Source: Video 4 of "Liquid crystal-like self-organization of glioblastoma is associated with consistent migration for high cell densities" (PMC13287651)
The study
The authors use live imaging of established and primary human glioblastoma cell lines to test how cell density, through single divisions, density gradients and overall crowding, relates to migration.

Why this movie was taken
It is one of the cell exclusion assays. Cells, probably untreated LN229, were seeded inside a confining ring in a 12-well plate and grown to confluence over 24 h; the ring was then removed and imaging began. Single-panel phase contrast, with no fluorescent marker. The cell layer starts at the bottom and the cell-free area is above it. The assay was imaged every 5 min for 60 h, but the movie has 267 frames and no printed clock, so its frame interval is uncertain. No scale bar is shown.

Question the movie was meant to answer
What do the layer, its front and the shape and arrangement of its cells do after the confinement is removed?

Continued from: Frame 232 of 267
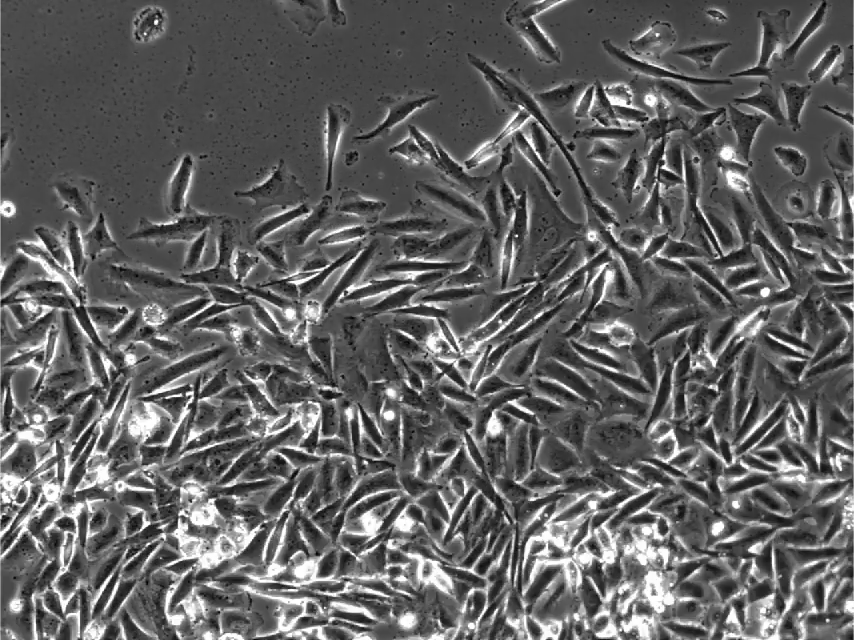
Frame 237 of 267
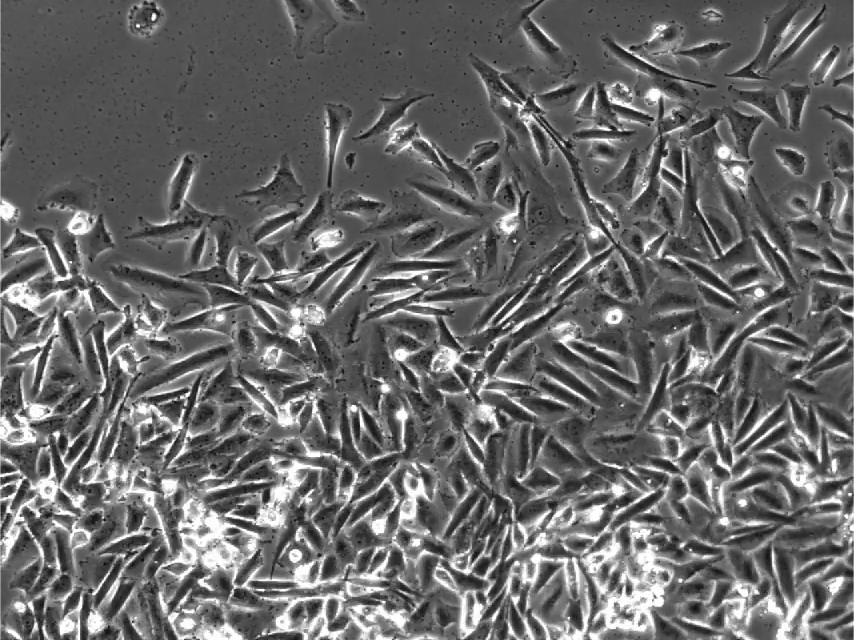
The visible outer front now turns back or stalls more than it invades. A spread cell enters from beyond the field with its broad end toward the sheet, and the bar-shaped cell forms a ruffled fan on its sheet-facing end. Open substrate therefore does not keep polarity pointing outward, perhaps because isolated cells repolarise spontaneously. The spindle that tore free broadens again without escaping. The follower stays a narrow rod, while another low-margin cell holds a broad crescent lamellipodium with little travel; the loner and stalked cell barely move.

Behind the bulge, slender cells pack more tightly into side-by-side stacks, one nearly parallel to the margin and one oblique, consistent with steric alignment. Beside them, a granular cell breaks into a compact sphere and a separate fragment, which fits death better than division. On the low side, the end-to-end file I described breaks into short, partly bright cells, so that lengthened stream was temporary; cell retraction or weak adhesion could explain it.

Behind the stalked cell, a cell becomes bright and ovoid and stays so, either preparing to divide or retracting. The deep granular cluster persists, still favouring dying or loosely attached cells.

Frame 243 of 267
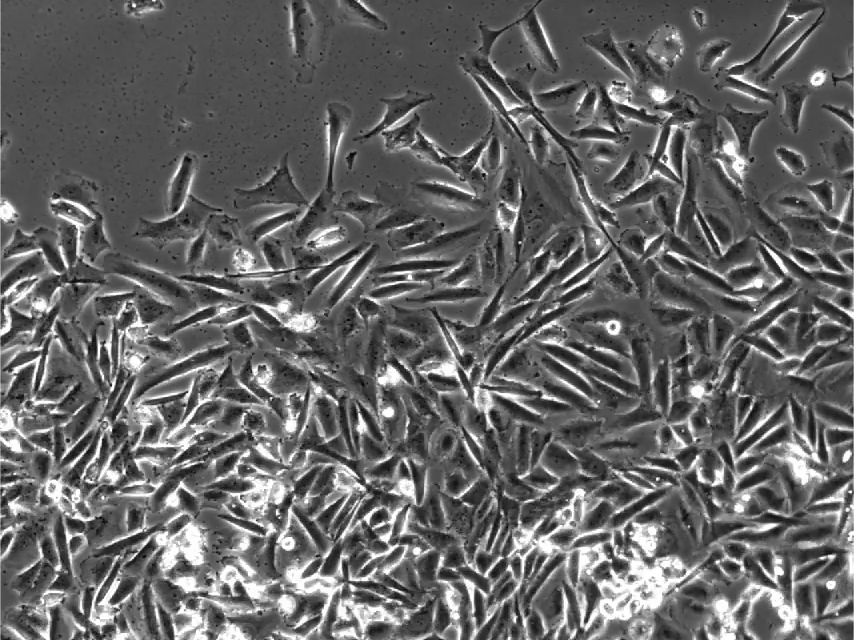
The outer cells keep switching polarity without a collective advance. The bar-shaped cell loses its sheet-facing fan, and the cell that came in from beyond the field narrows into a spindle still pointing at the sheet. The loner creeps to the edge of the field, while the stalked cell holds its place. Behind the stalked cell, the bright ovoid cell neither divides nor respreads, so lasting retraction or damage now looks likelier than mitosis.

Within the sheet, contacts are remodelling order locally. Behind the low margin, one cell stretches into a very slender process nearly parallel to the edge. Deeper, spindles gather into a fan converging on a narrow node, then partly shorten. In contrast, the radiating node behind the bulge persists, with a long spindle now leading into it. Steric alignment probably holds some boundaries while cell retraction dissolves others.

Both deep regions hold clusters of bright, rounded bodies that shift and regroup without clear respreading, which still suggests dying or loosely attached cells.

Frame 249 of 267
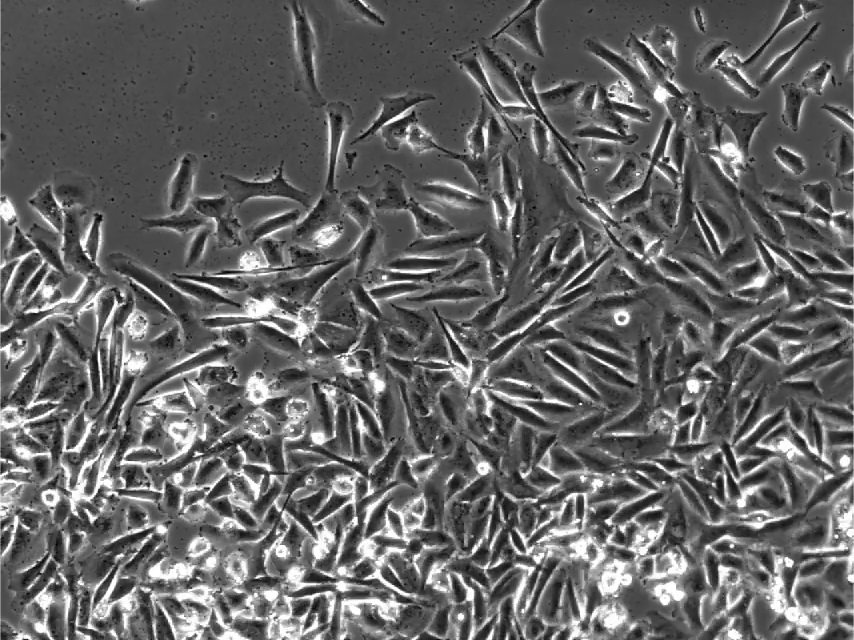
The front still makes no collective advance, while cells deeper in the sheet lose adhesion and aligned domains keep being remade. The loner has almost left the field. The cell that came in from beyond the field stretches back until its end meets the stalked cell's widened tip, so its polarity leads to contact rather than escape. At the low margin, a cell rounds up brightly for about one frame and then respreads as a single cell. It had rounded and flattened in the same way a few frames earlier, so repeated retraction fits and division does not.

Behind the low-side margin, several cells become round and granular and stay so, and a gap opens among their neighbours. Blebbing and early death fit this better than mitosis. The two deep clusters become smaller and looser, so their bodies are probably weakly attached rather than fixed at a defect.

Near the low margin, slender spindles join into a steep bundle along the direction of advance. The radiating node and stacked spindles behind the bulge persist, consistent with steric alignment maintaining local boundaries.

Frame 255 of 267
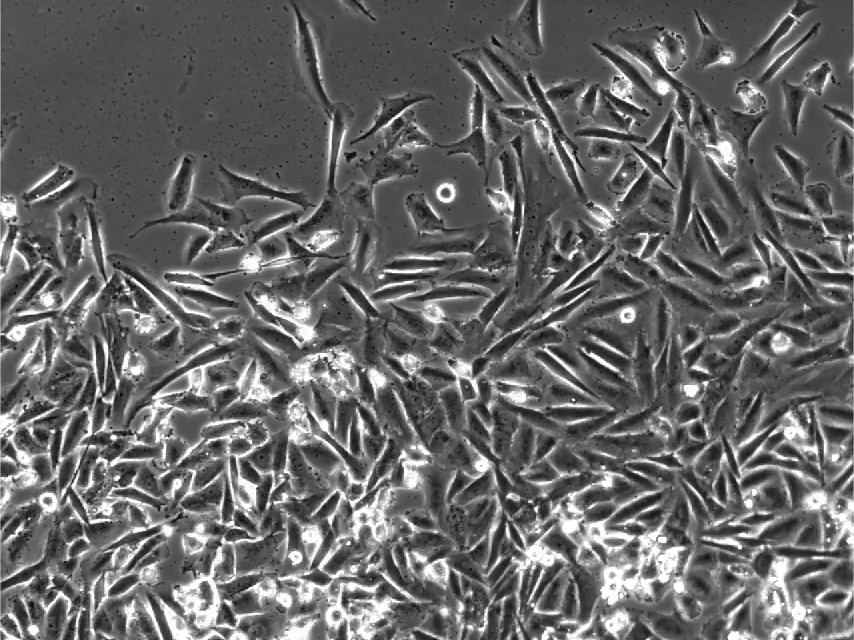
The sheet is losing adhesion in patches while its front stays in place. Behind the low-side margin, the gap I described widens as rounded, granular cells clear from it. Similar bodies then gather nearby into a large cluster without visible respreading, consistent with blebbing, dying cells that neighbours push along, although simple detachment is possible. Another cell on the high side also becomes round and granular.

In the notch, by contrast, a spindle brightens and quickly rounds into a smooth sphere that stays undivided. This looks more like mitotic rounding, but no daughters confirm it, and its departure from the substrate leaves a larger gap. The outer isolated cell remains tip-to-tip with the stalked cell, so their contact is more than a passing touch.

The steep bundle near the low margin breaks into shorter spindles. Behind the bulge, stacked spindles persist and the node still fans out despite blockier cells at its centre. Stable neighbours and low adhesion turnover probably help preserve these boundaries.

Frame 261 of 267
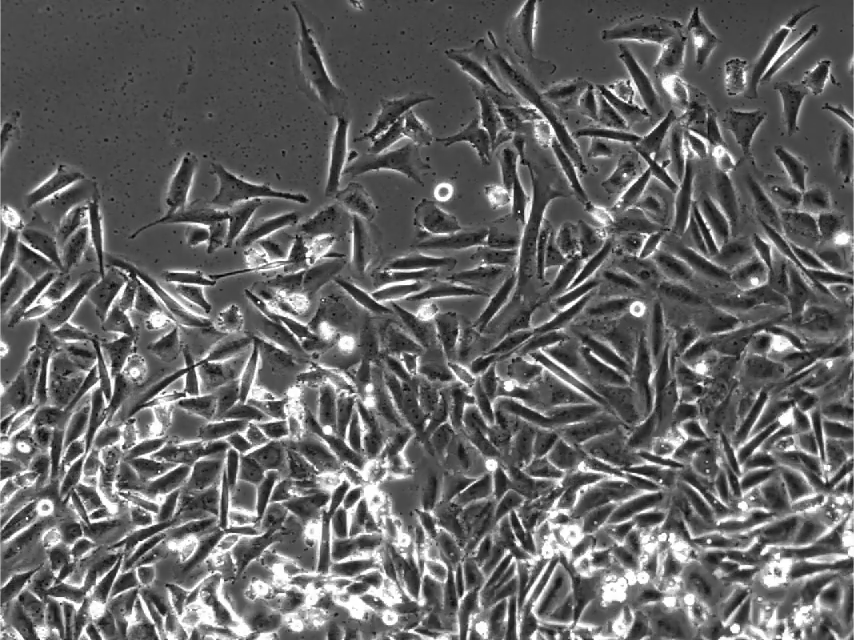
The sheet keeps losing adhesion in shifting patches, while the front still makes no collective advance. The large granular cluster behind the low-side margin breaks up quickly, leaving spread cells there and a few compact bright bodies nearby, so it was probably a loose collection of weakly attached or dying cells. Deeper, beside another gap, rounded cells gather into a bright node with spindles pointing toward it. Retraction around a failing patch could produce this as readily as a nematic defect.

The smooth sphere in the notch neither divides nor respreads for ten frames, whereas the clear division inside the bulge needed about three. This comparison holds whatever the frame interval is. Prolonged mitotic arrest therefore fits well, with detachment as the main alternative.

The outer cell shifts its body toward its contact with the stalked cell, which shortens into a rod, so polarity still favours contact over escape. Behind the bulge, a broadly spread cell narrows into a long spindle. The neighbouring stacks persist, while the radiating node loosens but remains recognisable.

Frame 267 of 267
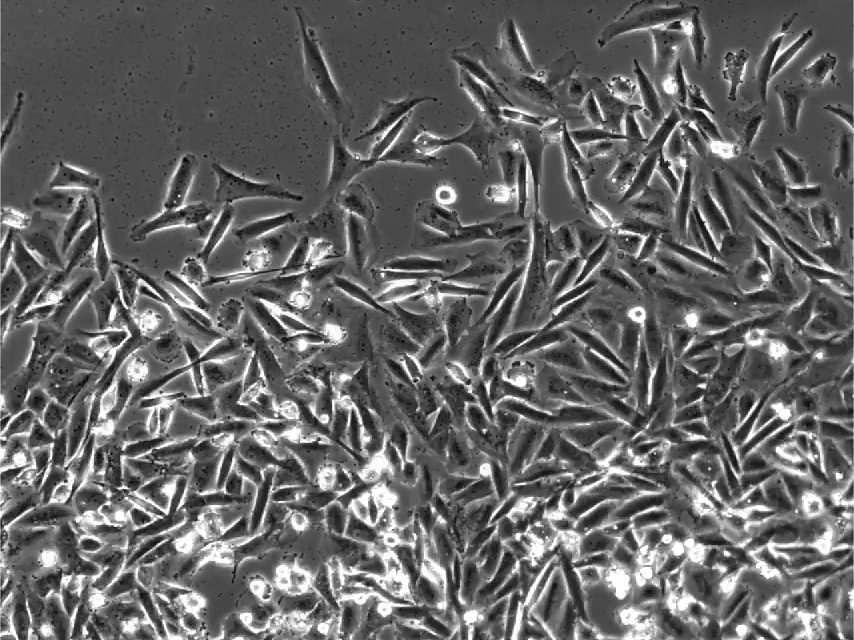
The sheet ends the movie still exchanging neighbours and losing adhesion in patches, without a collective advance. Behind the low margin, cells quickly close a small box-shaped gap by sliding and spreading across it. Deeper, another gap stays open as rounded, granular cells gather at its edge without visible respreading, which still favours dying or detached cells.

In the bulge, the long file of spindles breaks into shorter cells and a gap opens beside it, so tension or retraction probably exceeds weak cell-cell adhesion. The stacks and the fan of spindles further back persist. On the bulge's flank, a cell rounds brightly for about one frame and then flattens without a visible doublet, more like brief retraction than division. The notch sphere has now stayed undivided for about sixteen frames, further favouring arrest or detachment.

The stalked cell becomes branched and touches flank cells while keeping its outer contact, forming a loose bridge. Early spreading has thus given way to local turnover. The alignment with the advance that once spanned the rear zone is gone, with its order parameter now below 0.1, and only small parallel patches remain.

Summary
Removing the barrier lets crowded glioblastoma cells crawl into open substrate, lowering local density and giving them room to lengthen. At 5 min per frame 267 frames span about 22 h. The clear division stays round for only about three frames, and the companion LN229 layer's cell count roughly triples in about 150 frames, so 60 h (about 13 min per frame) is more plausible.

At frame 1 the cells are short, packed and unaligned. Edge cells then protrude outward and rear cells become spindles. The sheet covers about 31% of the field at frame 1, 63% by frame 97 and 83% by 229, then almost nothing more. The low margin slows from about frame 110 and shows only brief regrouping afterwards. Leaders outrun the sheet around 103–164 and later switch polarity or turn back. Alignment along the advance grows across the rear zone, peaks near frame 121 (order parameter about 0.6) and falls below 0.1 by the end. Meanwhile granular, rounded cells accumulate and gaps open.

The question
The movie shows clearly that the layer spreads, sheds single cells and turns packed polygonal cells into spindles (1, 35, 130, 164). The late stall is visible at the low margin and notch; the bulge's tip has already reached the field edge. Order is mostly local, with bends, nodes and an apex with +1/2 winding (115–130), but a regional alignment forms and dissolves. Over the whole sheet it stays weak (at most about 0.3, against 0.7 in the U138 exclusion movie), which agrees with the authors' "no signs of self-organization" for LN229. Migration and spreading dominate the expansion: one division is clear (121–126), but several cells stay round far longer without producing daughters (150–160, 173–183, 252–267). The movie cannot show that density causes the shape change.

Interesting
First, this movie behaves like the growth-arrested arm. Here the count of cell bodies levels off from about frame 115, deep cells thin out and rounding is prolonged. In the companion LN229 movie listed as mitomycin C, cells pack more tightly and brief rounding is far more frequent. The two files may be swapped; I am fairly confident of the contrast, less of the cause, since local death or poor conditions could contribute. Mitomycin C crosslinks DNA, and unrepaired crosslinks can lead to mitotic catastrophe (PMC4951507). Check the original labels, and test with EdU and phospho-histone H3.

Second, order rises as cells lengthen, then decays as rounded, granular bodies accumulate (109–267). Order also falls among the cells outside the bright patches, so the bodies do not merely hide it. Loss of neighbours may free spindles to turn, or both may follow from damage; I am moderately confident of the link. Use caspase dyes and map deaths against the orientation field.

Third, leaders turn back or keep contact beside open substrate (183, 237–267), and broad, thin cells lie beside bends and nodes (164, 212). The broad cells might be enlarged or polyploid after failed division and pin local orientation; confidence is low. Track cells with N-cadherin blocked, and measure DNA content before ablating the flat cells.

